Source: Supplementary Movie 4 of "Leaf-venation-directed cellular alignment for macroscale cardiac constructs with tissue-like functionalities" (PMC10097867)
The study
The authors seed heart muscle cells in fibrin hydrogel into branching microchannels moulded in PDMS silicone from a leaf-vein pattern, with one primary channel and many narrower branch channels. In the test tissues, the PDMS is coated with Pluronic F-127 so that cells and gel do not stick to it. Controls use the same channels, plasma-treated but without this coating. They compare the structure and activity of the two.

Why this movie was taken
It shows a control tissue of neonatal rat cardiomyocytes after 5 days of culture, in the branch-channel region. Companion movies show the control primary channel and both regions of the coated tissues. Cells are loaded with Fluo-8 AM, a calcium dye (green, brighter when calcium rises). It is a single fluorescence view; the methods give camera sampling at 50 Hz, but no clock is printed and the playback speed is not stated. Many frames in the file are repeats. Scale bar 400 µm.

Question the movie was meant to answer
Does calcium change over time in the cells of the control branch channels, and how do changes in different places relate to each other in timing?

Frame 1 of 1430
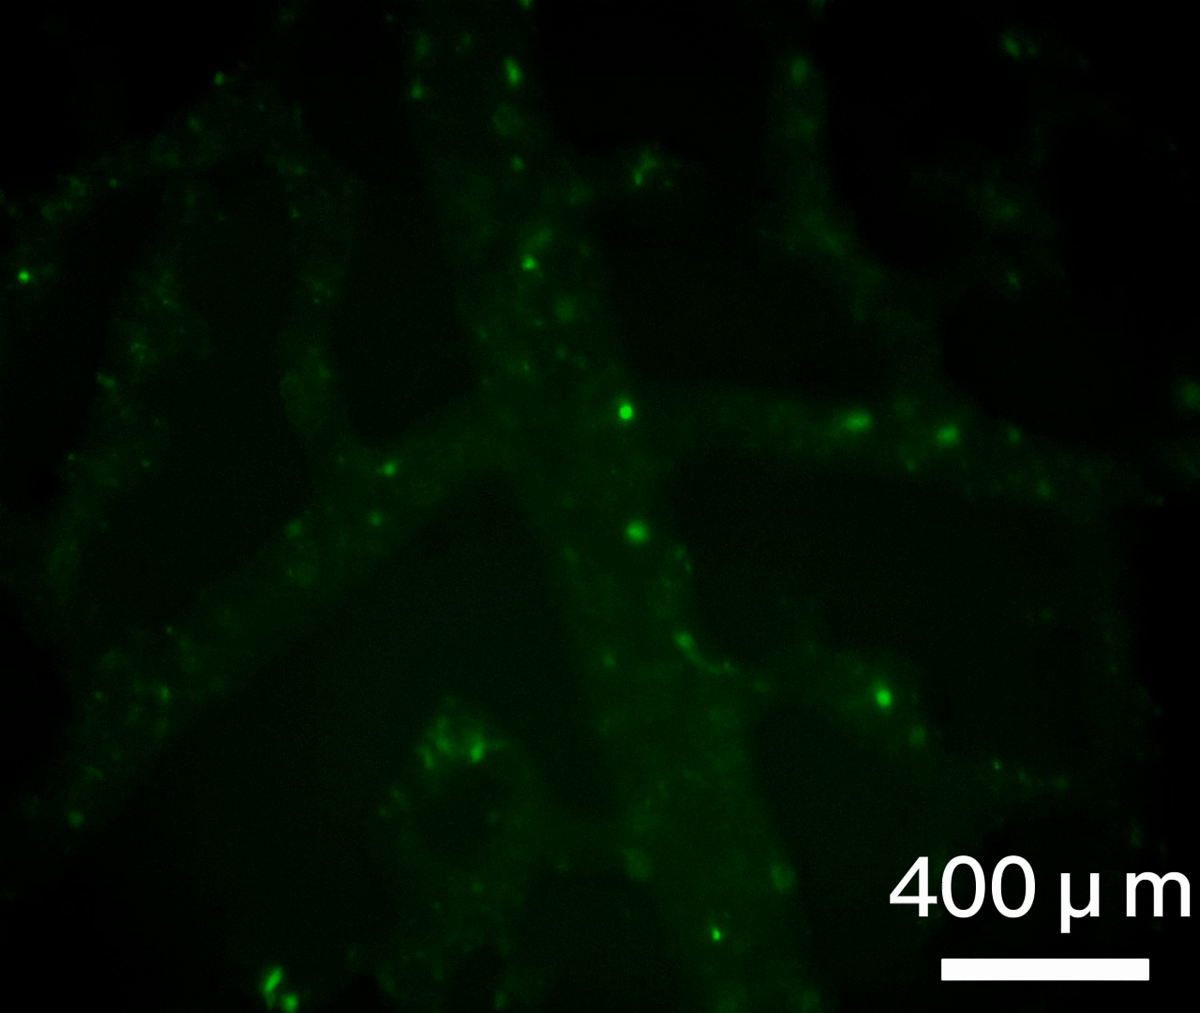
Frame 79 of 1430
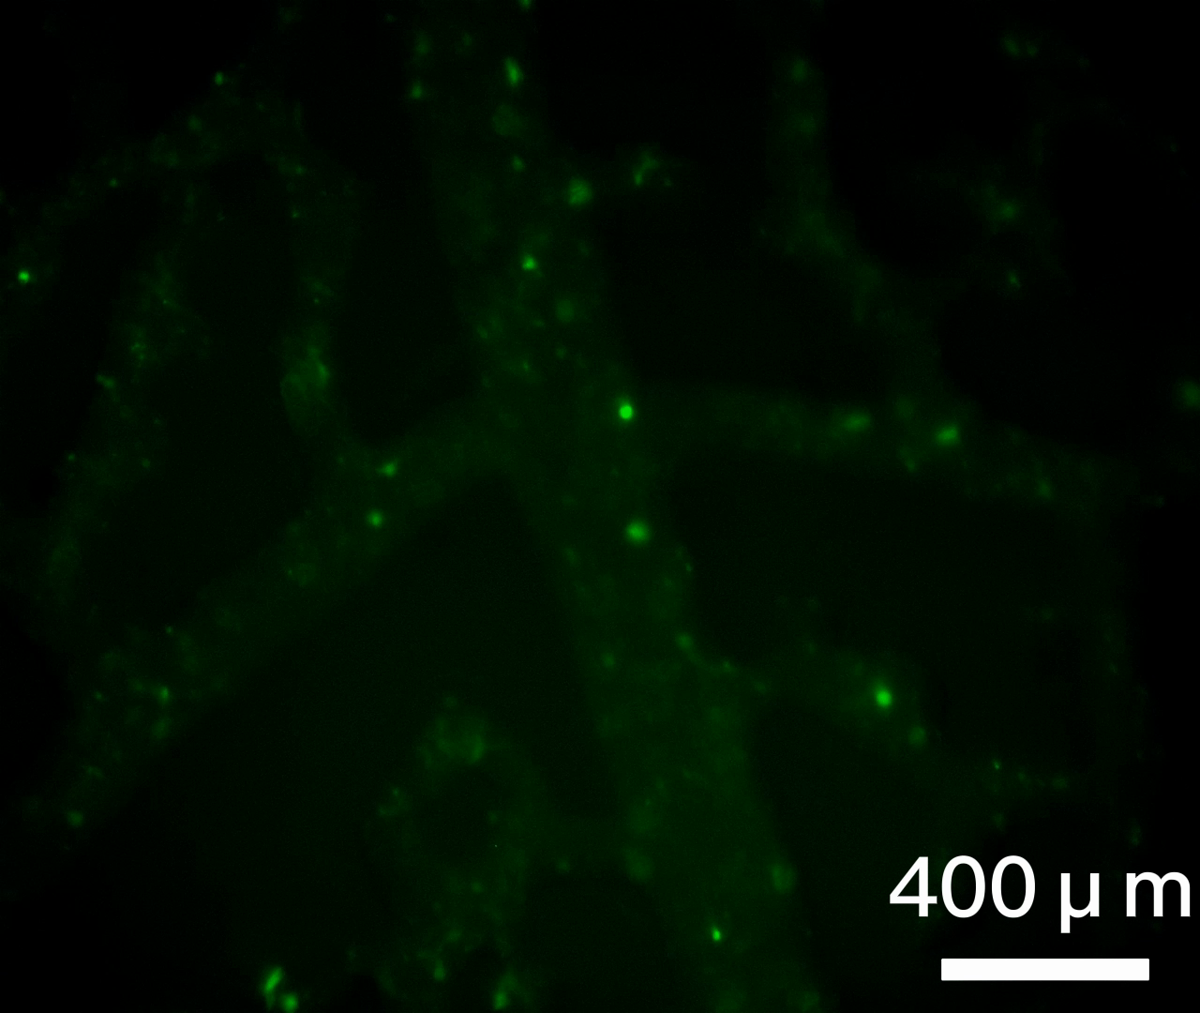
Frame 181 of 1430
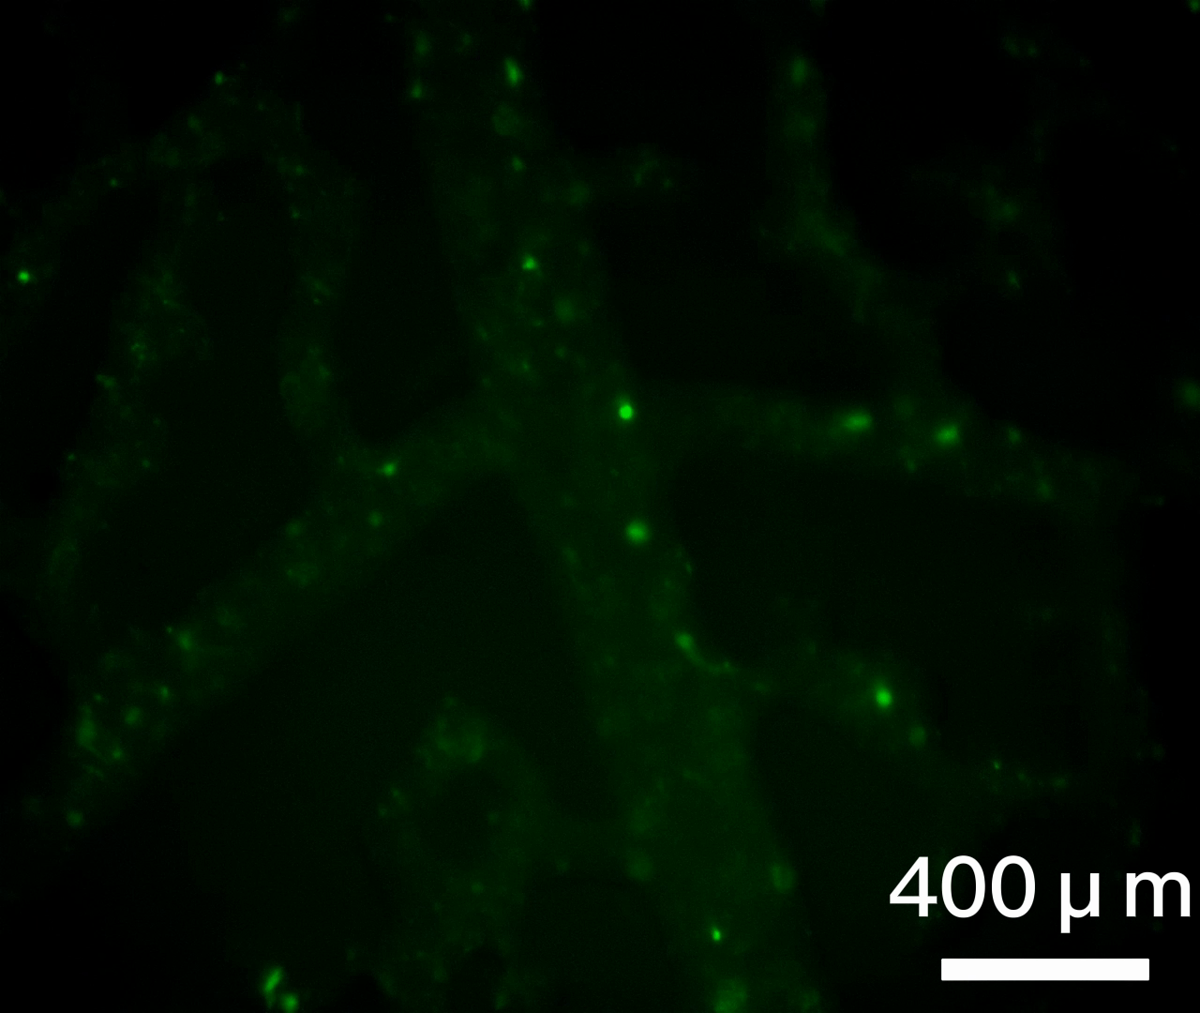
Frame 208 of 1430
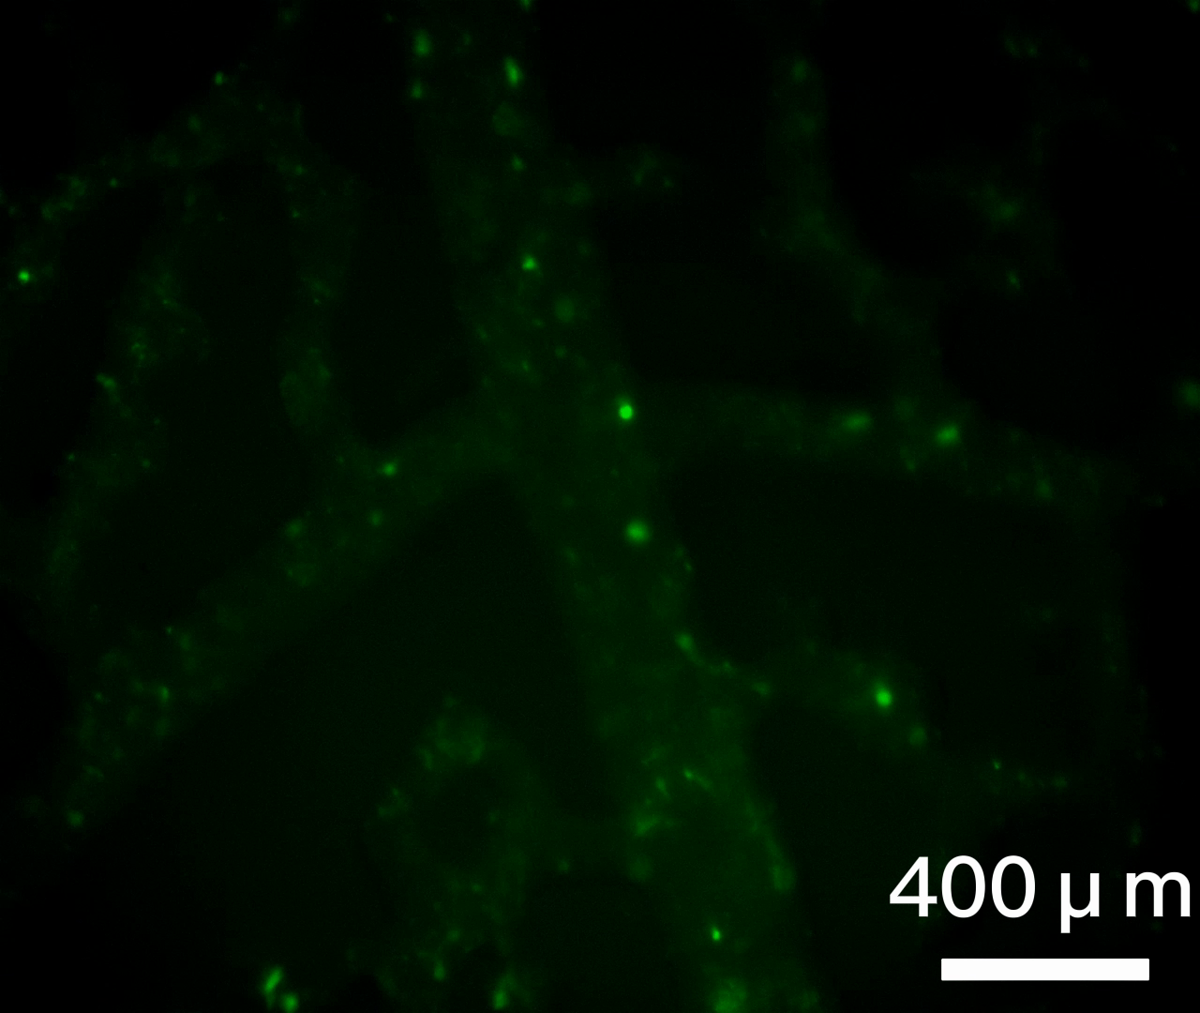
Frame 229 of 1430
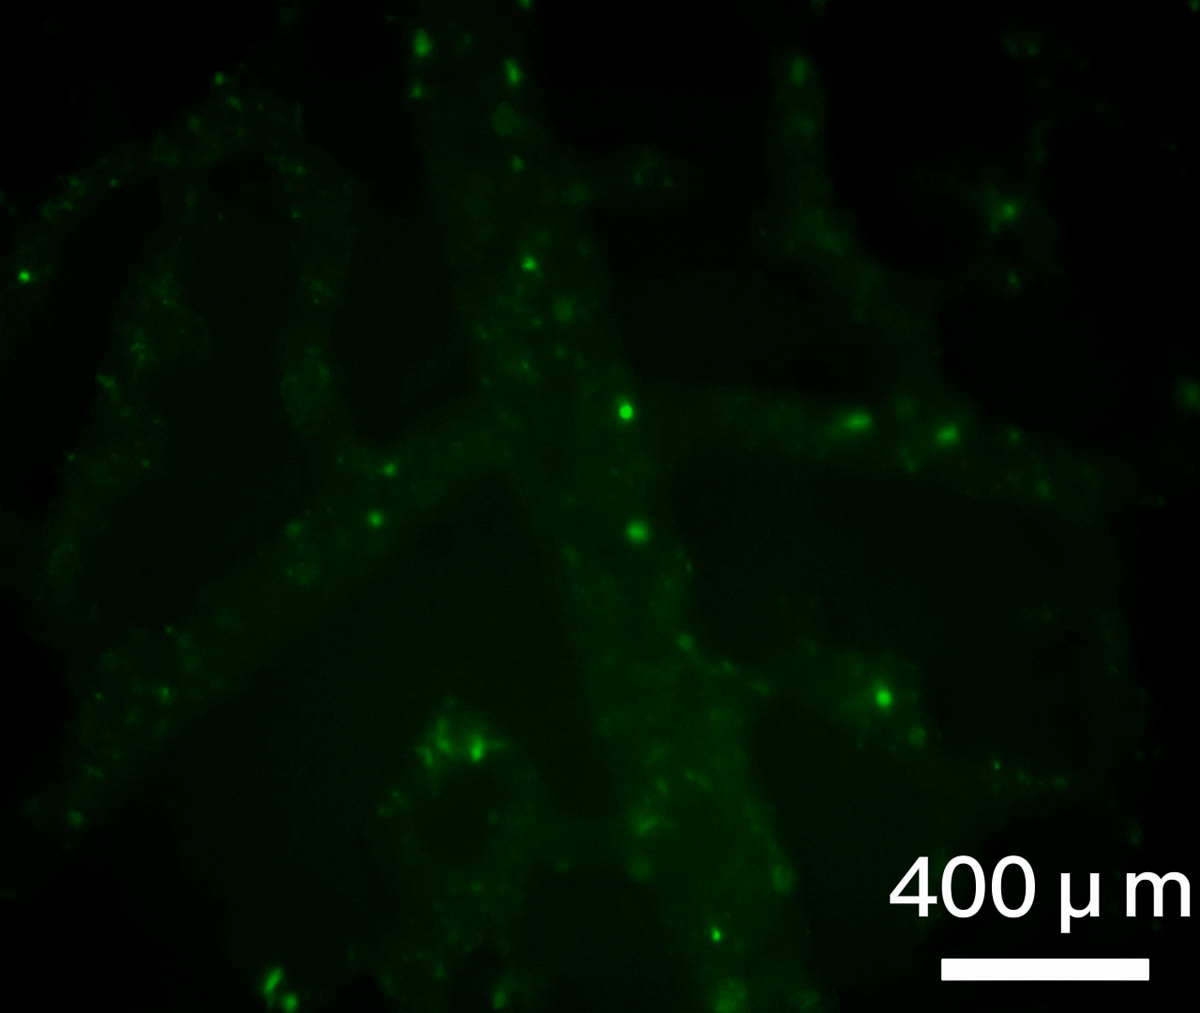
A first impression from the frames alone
A bright cell loses its signal around the time the fast shared rhythm of its branch stops. Seen: the inner bright cell of the right-hand branch is prominent to about 407, weaker at 447, missing by 472-488 and not recovered later. The rhythm shared over roughly 700 µm, with beats every 42-51 frames, fails after about 415, while the outer bright neighbour remains. Inference: the cell may have been the pacemaker or a necessary bridge, so that its failure silenced hundreds of micrometres. Or it was just one follower that fell to resting calcium when drive stopped. Known: fast beating raises diastolic calcium in heart cells, so a lower baseline after arrest is expected without death.

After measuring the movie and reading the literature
Bright cell dims because its group stops beating
In one cell of one movie, a heart cell that seemed to fade beat at full strength nine times, each time after five of the seven partner sites measured, and then settled to resting calcium when the shared rhythm stopped, so it looks like a follower and not the driver.

Not tested first: no ablation, pacing, voltage or viability dye exists, so the driver and the cause of the stop are unknown. This is one cell and one stop in one movie.

The bright inner cell does lose brightness when the fast rhythm stops, but it behaves as a follower. Of 200 distinct images it beats in the first 60 or so, nine times, with steady peaks. Its last beat, at frames 415 to 424, is full size; it then settles at resting level, still visible. A steady bright cell and off-branch spots rule out bleaching or focus.

Four of four upper-branch sites stop at the same beat. The inner cell's fall overlays the fall after earlier beats and continues because no new beat interrupts it; it matches cell A in proportion. Fast-relaxing B shows almost no baseline drop, as expected if the raised baseline was unfinished relaxation.

The inner cell rises later than five partner sites in nine of nine beats, at every threshold tried, and later than A in six to nine of nine. Against a wider claim, it is tied with cell F, and a fit puts it before F in eight of nine. One image is about 42 ms, so these lags are near the sampling limit.

It was not a needed bridge either. Tissue on its left and F on its right beat twice more after it stops, well above noise, and again near frames 1030 and 1250, while it stays silent. So two of seven partner sites went on: the upper branch stopped, not the whole group. The bright outer neighbour has its own rhythm and is no matched control.

The pacemaker and bridge readings are therefore not supported, and the reader's alternative, a follower going to rest, is. At the ninth beat the left tissue ran about one image ahead of the upper branch and kept its shorter period. That suggests failing conduction between weakly coupled parts, in line with low connexin-43 in control branches, but it is inference from one event.

No large coherent stop recurs in three companion movies; one small patch in the other control bursts and falls silent. The paper reports asynchronous puffs and plots five regions, none here; its supplement has no calcium figure. Fast bursts with pauses are already described for neonatal rat cells on PDMS (PMC4452796). What remains open is why this cell stayed silent among firing neighbours.

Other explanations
1. Inner cell was the pacemaker (about 2%). For: same rhythm and stop; before F in 8 of 9 by fit. Against: later than five sites in 9 of 9 beats.
2. Necessary bridge (about 5%). For: it lies between the left tissue and the junction. Against: left tissue and F beat together 4 times without it (2 extra beats, 2 late events), and the upper branch rises before it. A bridge to F alone is not excluded for the nine shared beats, but F's later beats show it was not needed.
3. The cell itself died or lost dye at the stop (about 3%). Against: normal last transient, unchanged outline, same stop as 4 of 4 upper sites. No viability dye.
4. Bleaching, focus, drift or repeated frames (below 2%). Against: steady bright cell, outer cell, off-branch spots.
5. Inner cell became inexcitable or uncoupled (about 15%, compatible with being a follower earlier). For: silent in 4 of 4 later firings of the tissue beside it. Against: it may be coupled only to the silent upper branch.
6. Re-entry ending (cause of the group stop, undetermined). For: period about 0.25-0.29 s. Against: visible sites rise within about one image and no circulating front is seen.

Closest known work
Nearest opened: PMC4452796, neonatal rat cardiomyocyte monolayers on PDMS, with unstable timing, pauses longer than 3 s, pauses between bursts of faster beats, and (on glass) re-entry with a 255 ms period. Same: cells, PDMS, fast bursts then silence, similar period. Differs: 2D, 48 h, no patterned branches, no single-cell order at a stop. What is left as new: only the particular order of one stop in a branched 3D control tissue.
PMC10097867 (source, opened): general asynchrony only.
Bub 1998 (PMC21500) and Bub 2003 on bursting and spontaneous termination in cardiac culture: seen only as references in PMC4452796; PMC21500 could not be opened, so leads, not tests.
Searches on frequency-dependent diastolic calcium gave no paper that I opened; that point rests on established knowledge.

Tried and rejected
A fit lag for weak site K (925,448) suggested it led; rejected because its trend follows drift of the outer cell, whose light reaches it. The transient fit hit its rise-time bound at several sites and fits the inner cell less well (rms 1.25), so threshold crossings carry the order claim; the fit's opposite sign for inner against F is reported, not dropped. A block-wise early/late activity map mixed single slow events with true stops; the beat-count test that replaced it still counts weak blocks and is used only for comparison. My first wording, that the cell rises 'after the others' and 'never leads', was too wide because F is tied or later, and is narrowed here.

